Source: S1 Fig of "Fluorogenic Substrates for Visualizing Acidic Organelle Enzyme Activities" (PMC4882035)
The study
The authors synthesise dye-based enzyme substrates carrying a weakly basic group meant to direct them to acidic organelles such as lysosomes, and test whether they can report enzyme activity in living human cells from healthy donors and from patients with lysosomal storage diseases.

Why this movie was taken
It follows one substrate in live cells during loading. The cells are healthy-donor human fibroblasts (line AG06173, TIG-1) with 5 µM compound 4, a dichlorofluorescein bearing two acetylated glucose groups. It is designed to be non-fluorescent until esterases remove the acetates and β-glucosidase removes the sugars; green therefore reports released dye. Single panel, green (GFP) channel only, with no nuclear, membrane or separate lysosome marker. Widefield EVOS Auto FL microscope, 40X objective. Printed labels give the cells, dose and time, from 0 to 16 hours; about 19 distinct images are held over 270 video frames. The exact interval is not stated and no scale bar is visible in the frames supplied.

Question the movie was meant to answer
During incubation with compound 4, does green fluorescence in the cells change, and if so, when and where within the cells?

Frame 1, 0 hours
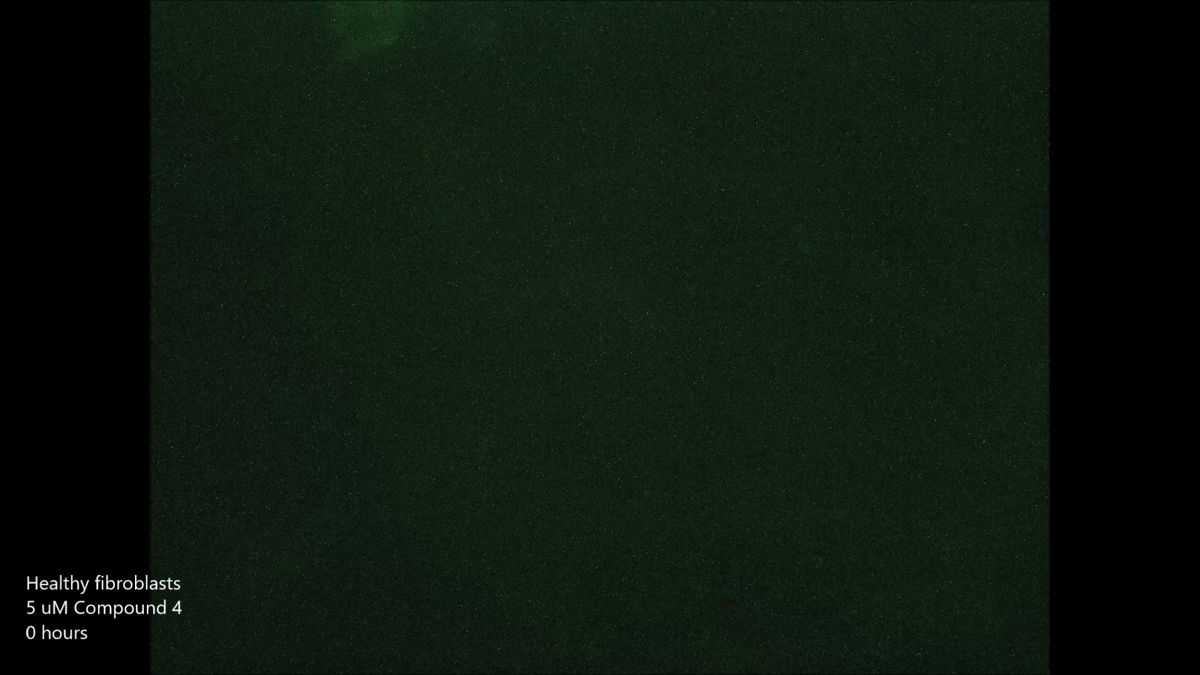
These human fibroblasts digest glycolipids in their lysosomes, where proton pumps keep the lumen near pH 4.5-5 and acid β-glucosidase (glucocerebrosidase, the enzyme deficient in Gaucher disease) removes glucose from glucosylceramide. Compound 4 tests that step. Its acetate groups should help it cross membranes, and its weakly basic group should become protonated and trapped in acidic compartments. Esterases must then expose the sugars and β-glucosidase must remove them before the dichlorofluorescein can fluoresce fully. Chlorination lowers the dye's pKa, so released dye should still emit in acid better than plain fluorescein. The signal therefore reports the combined outcome of uptake, two kinds of hydrolysis and dye retention. Non-lysosomal β-glucosidases could also contribute, and without a lysosome marker, location must be inferred from pattern.

At 0 hours the cells have released no dye that can be assigned to them: the field is dim background and noise, with no cell outlines, dark nuclei or perinuclear puncta. The substrate is thus effectively silent at the start, and the autofluorescence of most cells is too weak here to reveal them. One faint patch at the field's edge has a fairly definite rim but no puncta or nucleus. It is probably debris or an autofluorescent or rounded cell; glowing before the substrate has had time to work, it is poor evidence of enzyme activity.

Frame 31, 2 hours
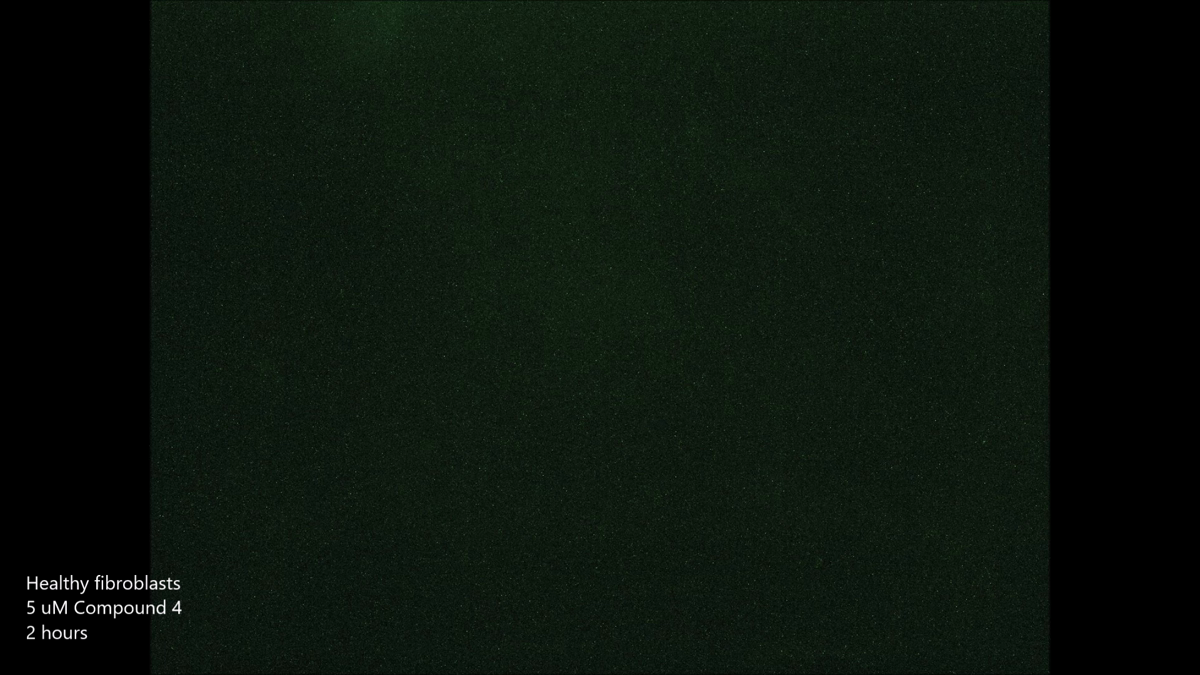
The fibroblasts have still released no detectable dye after 2 hours: no cell outline, dark nucleus or perinuclear punctum rises above the noise. A very faint, broad haze in the middle of the field was already weakly present at 0 hours and has no cell-like structure, so it cannot count as a first signal.

The delay helps interpret the probe. Dyes masked only by esters light up fast: HeLa cells load brightly with fluorescein diacetate in 5 minutes (PMC2001592). Sugar masking alone need not be slow either, because another di-glucoside dye, PFB-FDGlu, gives a rising signal over the first hour in neural cells (PMC10613732), though at a different dose and in different cells. The long silence here therefore may reflect slow entry, slow deacetylation that leaves blocked sugars poorly suited to β-glucosidase, the need to lose both glucoses, or simply a product level below detection. This frame cannot separate these.

The patch at the field's edge has dimmed and lost its rim, the opposite of what steadily accumulating, retained product would do, which supports treating it as material that moved, defocused or bleached.

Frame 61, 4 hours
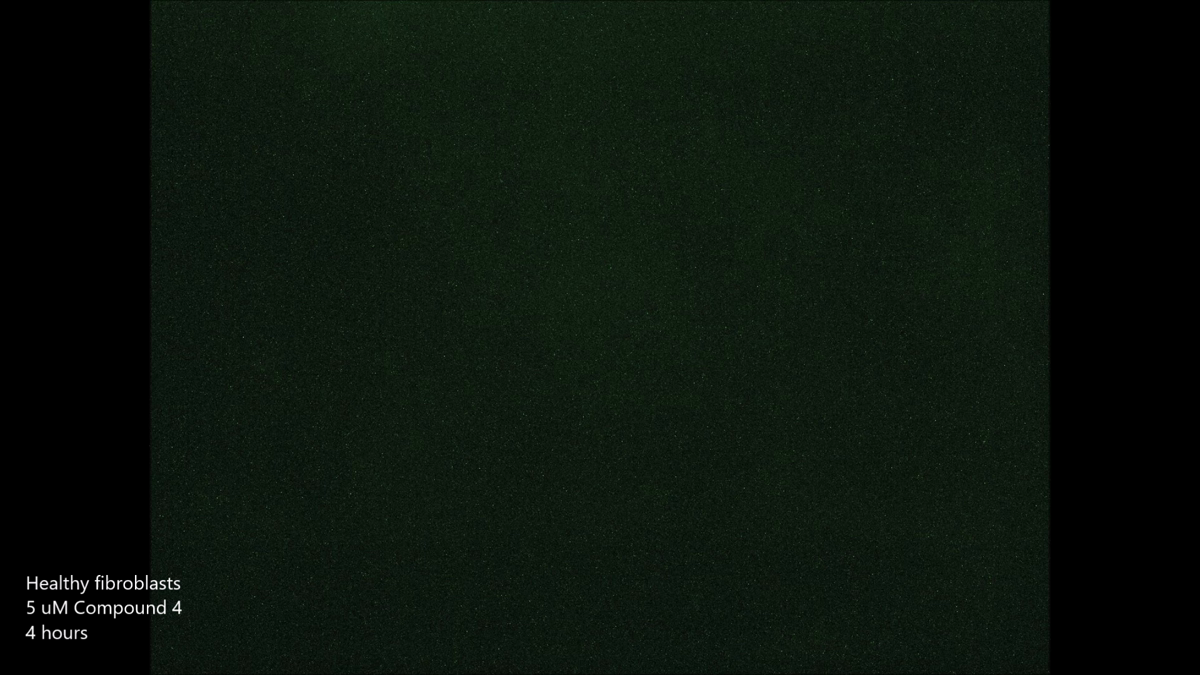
The fibroblasts may be starting to release dye, but at 4 hours the evidence is still marginal. A second weak patch has appeared near the side of the field, a few intensity levels above its surroundings and more than cell-free areas vary between these frames, so it is the better candidate for a first cellular signal. The faint central haze persists with hardly more contrast than at 2 hours. Its return in the same place rules out random noise, but because it was weakly there from the start, uneven illumination explains it at least as well as a cell.

Neither patch has a cell edge, a dark nucleus or perinuclear puncta, so neither can be assigned to cytosol or lysosomes. If the new patch is cellular, it is probably the first trace of fully or partly unmasked dye, blurred by widefield collection. A focus shift could look similar. Either way, net build-up of bright product remains very slow.

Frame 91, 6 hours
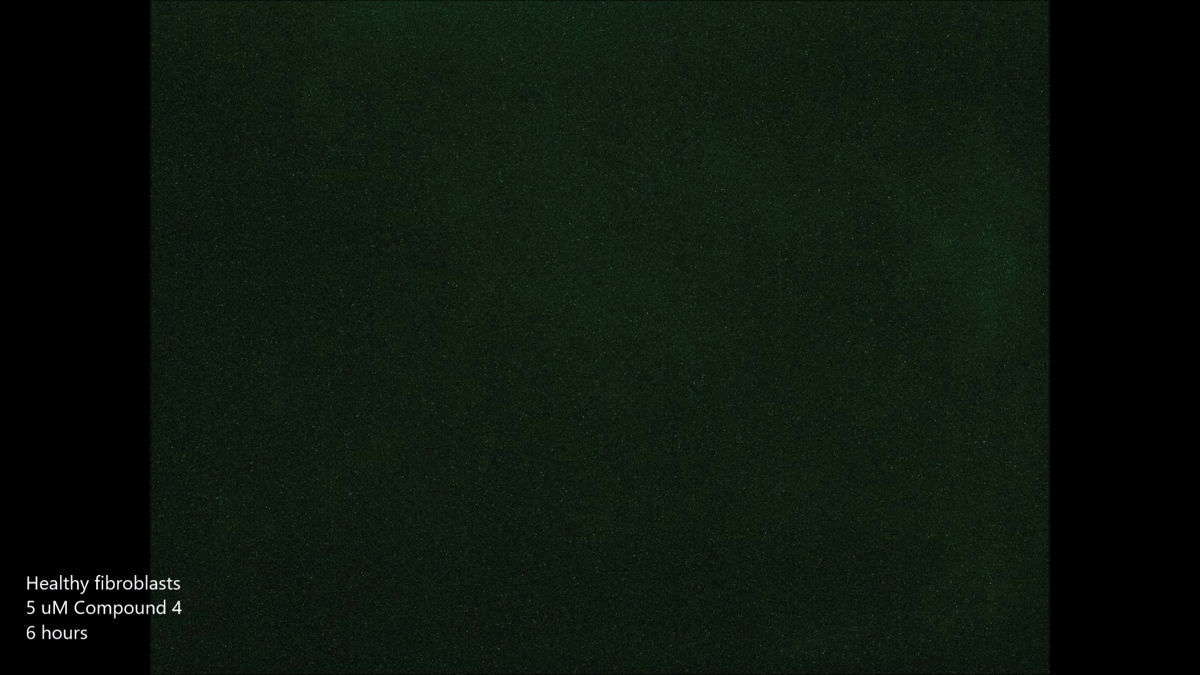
At least one fibroblast has probably begun to hold released dye, though the signal is still barely above background at 6 hours. The second patch noted at 4 hours has persisted and become more concentrated, with a small, faint spot beside it, and another faint area has risen near the lower edge on the same side. Dye dispersed in the medium should not gather like this, so retention in or on cells is the likelier source. With no dark nucleus, cell edge or resolvable puncta, neither patch can be called lysosomal.

The central haze has gained no contrast, so the case for its being cellular is no stronger. The background is slightly brighter than at 4 hours but still below its level at 0 hours, so it has varied without following dye production; a small illumination or camera change explains it better than dye leaking into the medium.

If the patches are cellular, their slow growth fits a probe that becomes bright only after several cuts, with some product perhaps escaping meanwhile. It does not reveal which step is slow.

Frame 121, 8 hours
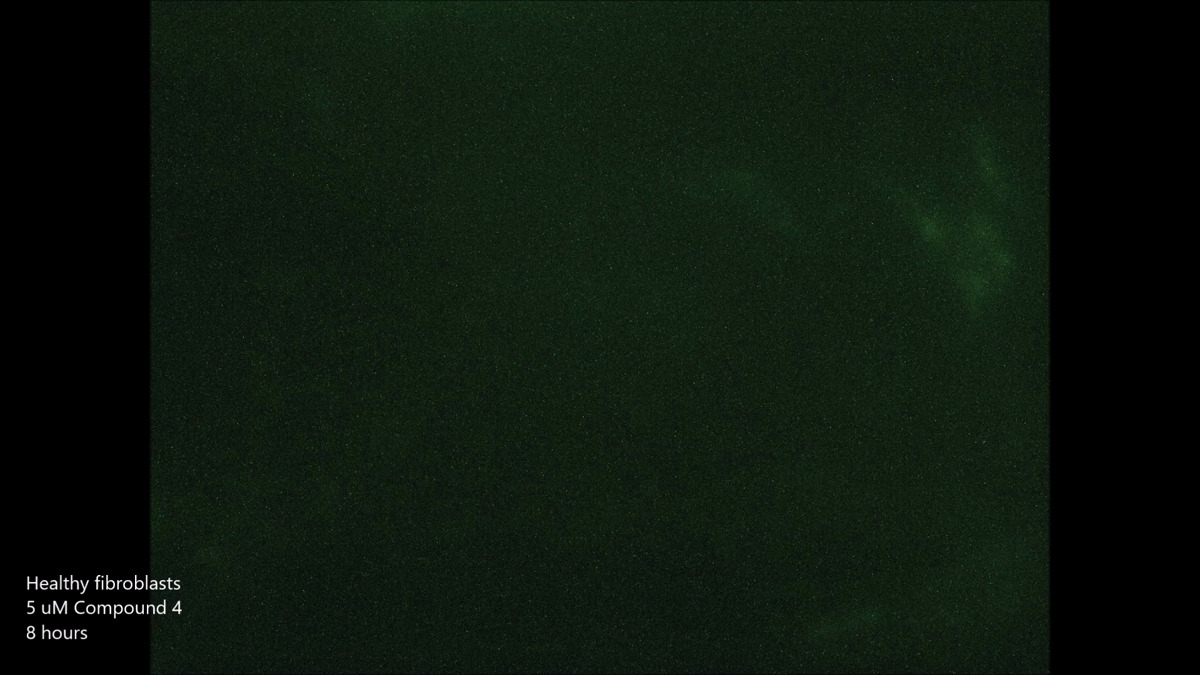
Several fibroblasts now hold released dye, the first convincing cellular signal in this movie. The weak patch and neighbouring spot from 6 hours have grown into a cluster of elongated, tapering shapes with brighter foci. A separate curved band has appeared nearby, along with a fainter streak near the field's lower edge, beside the still shapeless area that began to rise there at 6 hours. Such spindle-like forms fit fibroblasts or parts of them, which supports the earlier cellular reading. The central haze has gained neither contrast nor a cell shape, so what it is remains open.

In the cluster, band and streak, the gain over these two hours exceeds that of the previous six. A lag is expected when intermediates must build up before the final, brightening cut, although a focus change could exaggerate it.

The uneven signal, with gaps and foci, argues against dye filling the cytosol evenly. The foci may be blurred groups of lysosomes and the curved band may skirt a nucleus, but neither is resolved. Differences between cells could reflect uptake, enzyme activity, retention or focal height.

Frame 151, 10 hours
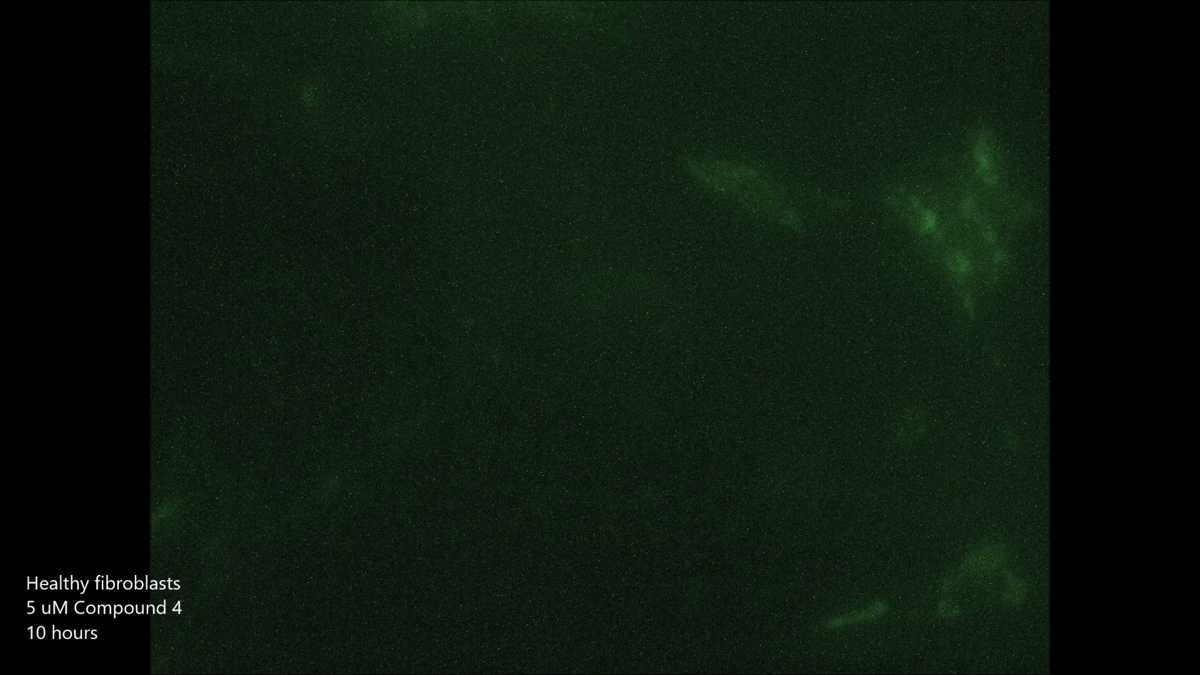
The fibroblasts are holding more released dye, and more of them, or more parts of them, now show it. The cluster seen at 8 hours has brightened into distinct foci joined by weaker, tapering signal. The shapeless area near the lower streak has become a defined group. A weak band has brightened along the upper edge, faint spots have appeared on the side opposite the cluster, and a soft patch now stands out where the central haze lay, which makes that haze likelier to include a cell. Sharper edges, especially on the rod-like streak, suggest better focus explains part of the gain.

Dye in the cells is rising, so production exceeds loss there. Continued enzyme turnover with trapping in acidic compartments would do this, though trapping is not shown directly. The surrounding background has not risen, but this says little about leakage, because dye escaping into the large volume of medium would be diluted.

The foci fit crowded lysosomes better than freely diffusing dye, but thicker cell regions could look similar. The curved band now reads as a filled spindle, weakening my idea that it skirted a nucleus. The lower group arcs around a darker centre, possibly a nucleus or just a gap between cells. Much of the field remains dark, but without a cell marker those areas may be non-responding cells or empty space.

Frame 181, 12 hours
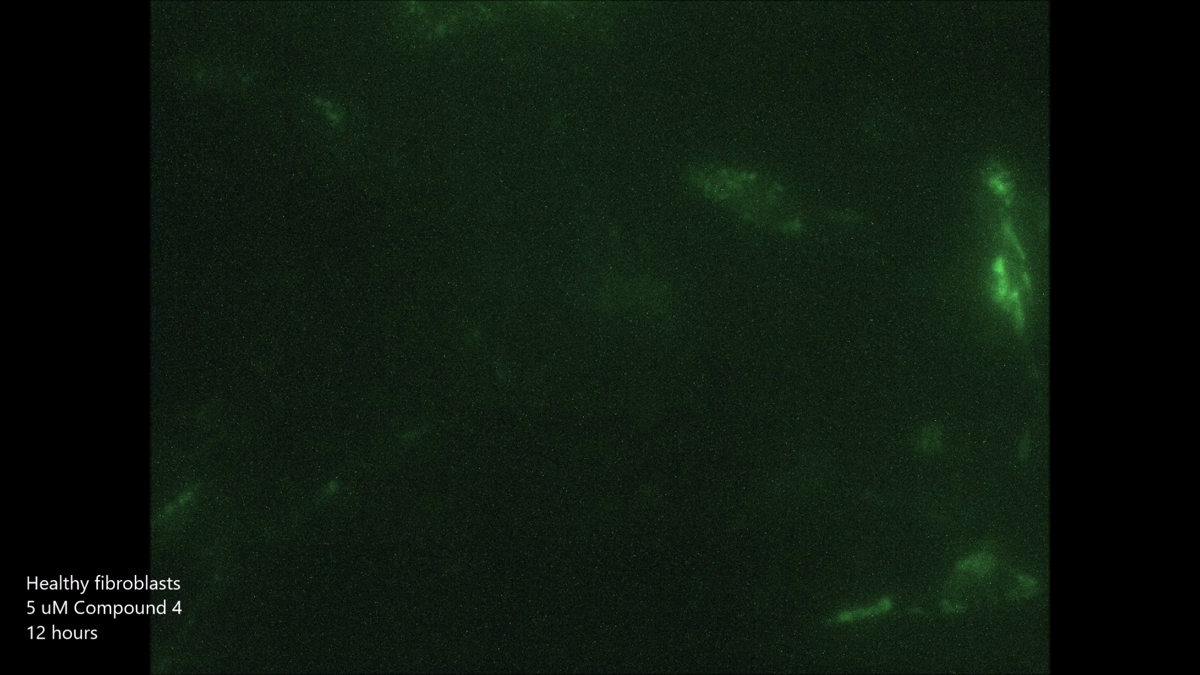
The fibroblasts continue to accumulate released dye, and its granular pattern now gives the best evidence so far for storage in vesicles. The spindle that looked evenly filled at 10 hours resolves into small grains with dimmer gaps, and the cell at the upper edge also shows grains. Lysosomes trapping the product would look like this; sharper focus probably helps reveal the grains, and without a marker they could be other acidic vesicles.

The brightest cluster has also changed shape: its spread arms have drawn together into an intense band little more than a third as wide. Its peak brightness has more than doubled while the total light from that area rose only about 30%, so one or more cells probably retracted or migrated and packed their dye into a thinner, taller profile, with new hydrolysis adding less. The spindle and lower streak brightened while nearly holding position, which packing cannot explain. On the side opposite the cluster, the faint spots of 10 hours have become short, aligned streaks, and the mid-field patch has brightened, so accumulation is not confined to the cluster.

The lower group still surrounds a dark centre, making an unstained nucleus somewhat likelier, though a gap remains possible.

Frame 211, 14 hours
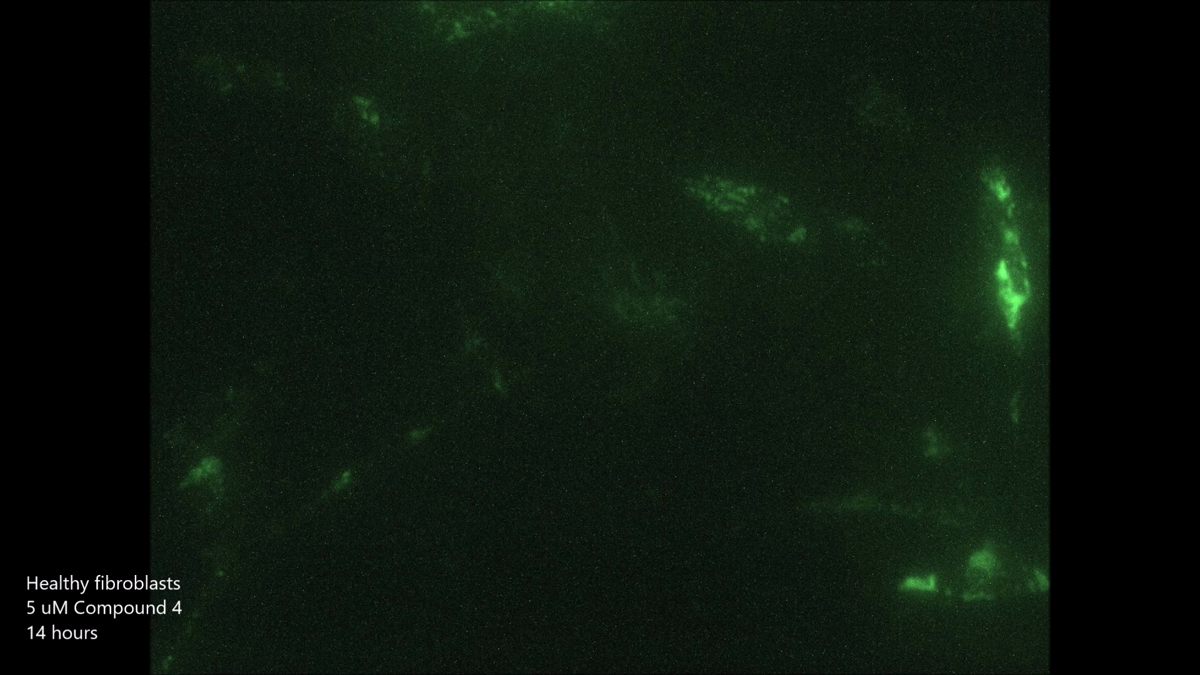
The fibroblasts are still accumulating released dye, and more clearly in discrete bodies. The spindle's grains are brighter and separated by darker gaps, and those of the cell at the upper edge have sharpened too, so dye is being held in vesicles rather than filling the cytosol; acidic lysosomes remain the likeliest store, though unproven here. Averaged over the spindle, signal rose by about a fifth while its brightest grains gained about a third, so part of the change is dye gathering into grains or better focus.

More cells or cell parts are now detectable. A tapering form barely traceable at 12 hours now stands out above the lower group, and the aligned spots on the side opposite the cluster are joined by a faint line, as if along a thin cell process. The mid-field patch has gained fine texture and thin extensions and now looks cellular.

The cells are also moving. The lower streak has shortened by roughly 40% and shifted toward its neighbouring group while the spindle barely moved, which argues against stage drift. That group's dark centre has partly closed, weakening the nucleus reading. The brightest cluster borders an elongated dark gap, possibly a nucleus; compaction may contribute to its brightening.

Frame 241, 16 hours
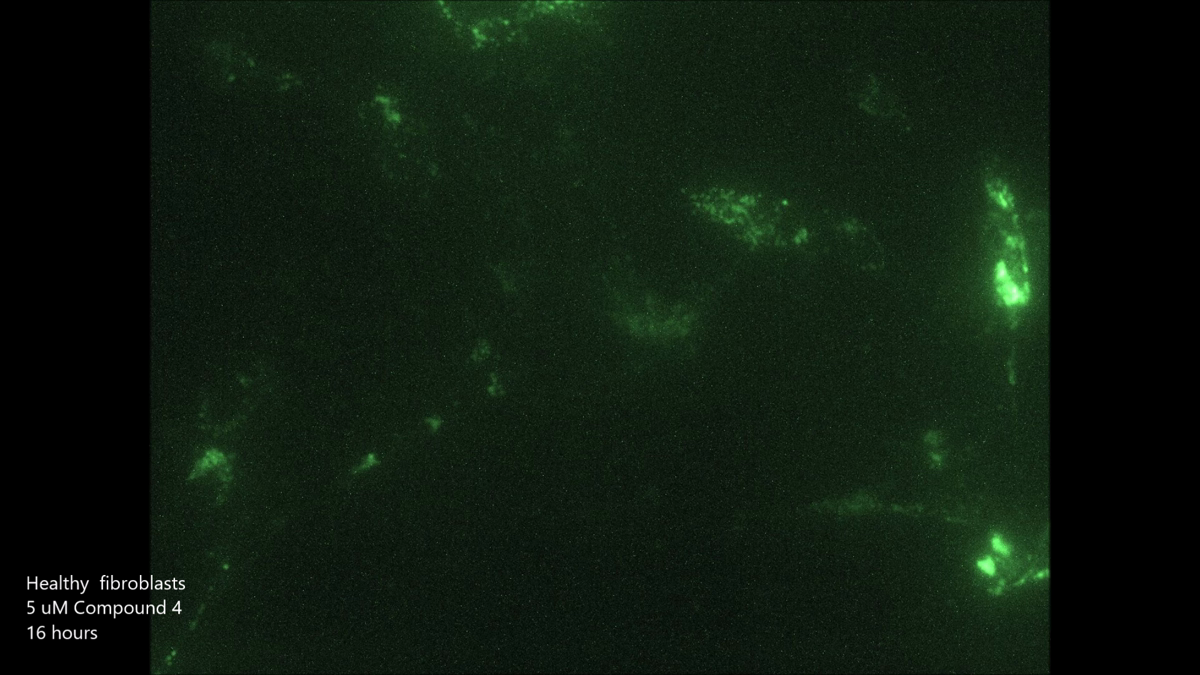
The fibroblasts are still accumulating released dye at 16 hours with no plateau, so unmasking still appears to outpace loss; the brightest bodies now saturate the image, so their gain is understated. The spindle's grains have sharpened into many separate puncta: its average signal rose by roughly a quarter while its brightest grains gained about half, as expected if dye is concentrating in vesicles, though better focus would do the same. The cell at the upper edge, granular since 12 hours, now shows crisp puncta bordering a darker area, perhaps its nucleus. Storage in vesicles, probably lysosomes, is therefore better supported, but the pattern shows where dye is held, not where it was cut.

Cell movement and contraction still complicate the brightness. The lower streak has moved again toward its neighbouring group and probably rounded up into one of the two intense bodies now there, beside a beaded process. This rearrangement further weakens my nucleus reading there. The brightest cluster has also condensed toward one end. Its large bright mass could be packed vesicles or a rounding, stressed cell, and its surrounding glow is probably out-of-focus light rather than leakage.

The mid-field patch has brightened into a finely granular crescent, making it more likely to be cellular. Overall, signal emerges after hours of lag and remains uneven between cells.

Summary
Human fibroblasts break down glycolipids in acidic lysosomes, where acid β-glucosidase removes glucose. Compound 4 should enter cells, collect in acidic compartments through its weak base, and become fully fluorescent after esterases remove the acetates and β-glucosidase removes both sugars. Brightness therefore reflects uptake, two kinds of hydrolysis and dye retention.

The cells showed no convincing signal from 0 to 4 hours; one faint patch appeared at 4 hours and strengthened by 6. By 8 hours several elongated, cell-like forms held released dye. Signal rose through 10 hours, and at 12 hours a spindle-shaped cell and a cell at the upper edge resolved into grains. By 14 to 16 hours these were separate puncta, more cells or processes were visible, and no plateau had appeared. Dye release in the cells thus outpaced loss, but dilution in the medium would hide leakage. Improving focus probably exaggerated the gain and sharpened the grains, while cell movement and compaction concentrated dye in the brightest regions, which saturate the image at 14 to 16 hours.

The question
The movie answers this partly. Green fluorescence clearly increases: the 0- and 2-hour frames lack cell signal, 8 hours shows the first cell-like forms, and 12 and 16 hours show strong further gain. The exact onset is uncertain, because the 4- and 6-hour patch was marginal and focus changed.

Location is less certain. The 12- to 16-hour frames show puncta, most clearly in the spindle-shaped cell and the cell at the upper edge, so dye is held largely in vesicles there. Lysosomes are likely, but no marker confirms them. The movie cannot show where the cuts occurred or that β-glucosidase made them; that needs an inhibitor or enzyme-deficient cells.

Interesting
First, signal appears after a lag of roughly four to eight hours, whereas another di-glucoside dye, PFB-FDGlu, brightens within an hour in neural cells and then partly spreads into the cytosol (PMC10613732). Slow uptake, slow deacetylation, dim one-sugar intermediates or low sensitivity could cause the delay here. I am fairly confident of the delay, less of its length. Timed extracts analysed by LC-MS, with focus locked, would show which intermediate accumulates.

Second, cells differ greatly at 16 hours: some hold bright puncta, while the mid-field patch, though brightening since 10 hours, is still a dim, finely granular crescent. Lysosome content, enzyme activity or focal height could explain this. The difference is clear, its cause is not. Z-stacks with a lysosome dye, a membrane label and single-cell enzyme measurement would separate these.

Third, the brightest cluster draws in to little more than a third of its width between 10 and 12 hours and condenses further by 16, while the lower streak shortens, moves and probably rounds up within the neighbouring group. This could be ordinary migration, or stress from dye, base or light. The shape change is fairly certain, toxicity only a guess. Transmitted-light imaging, a viability dye, and vehicle and unilluminated controls would test it.

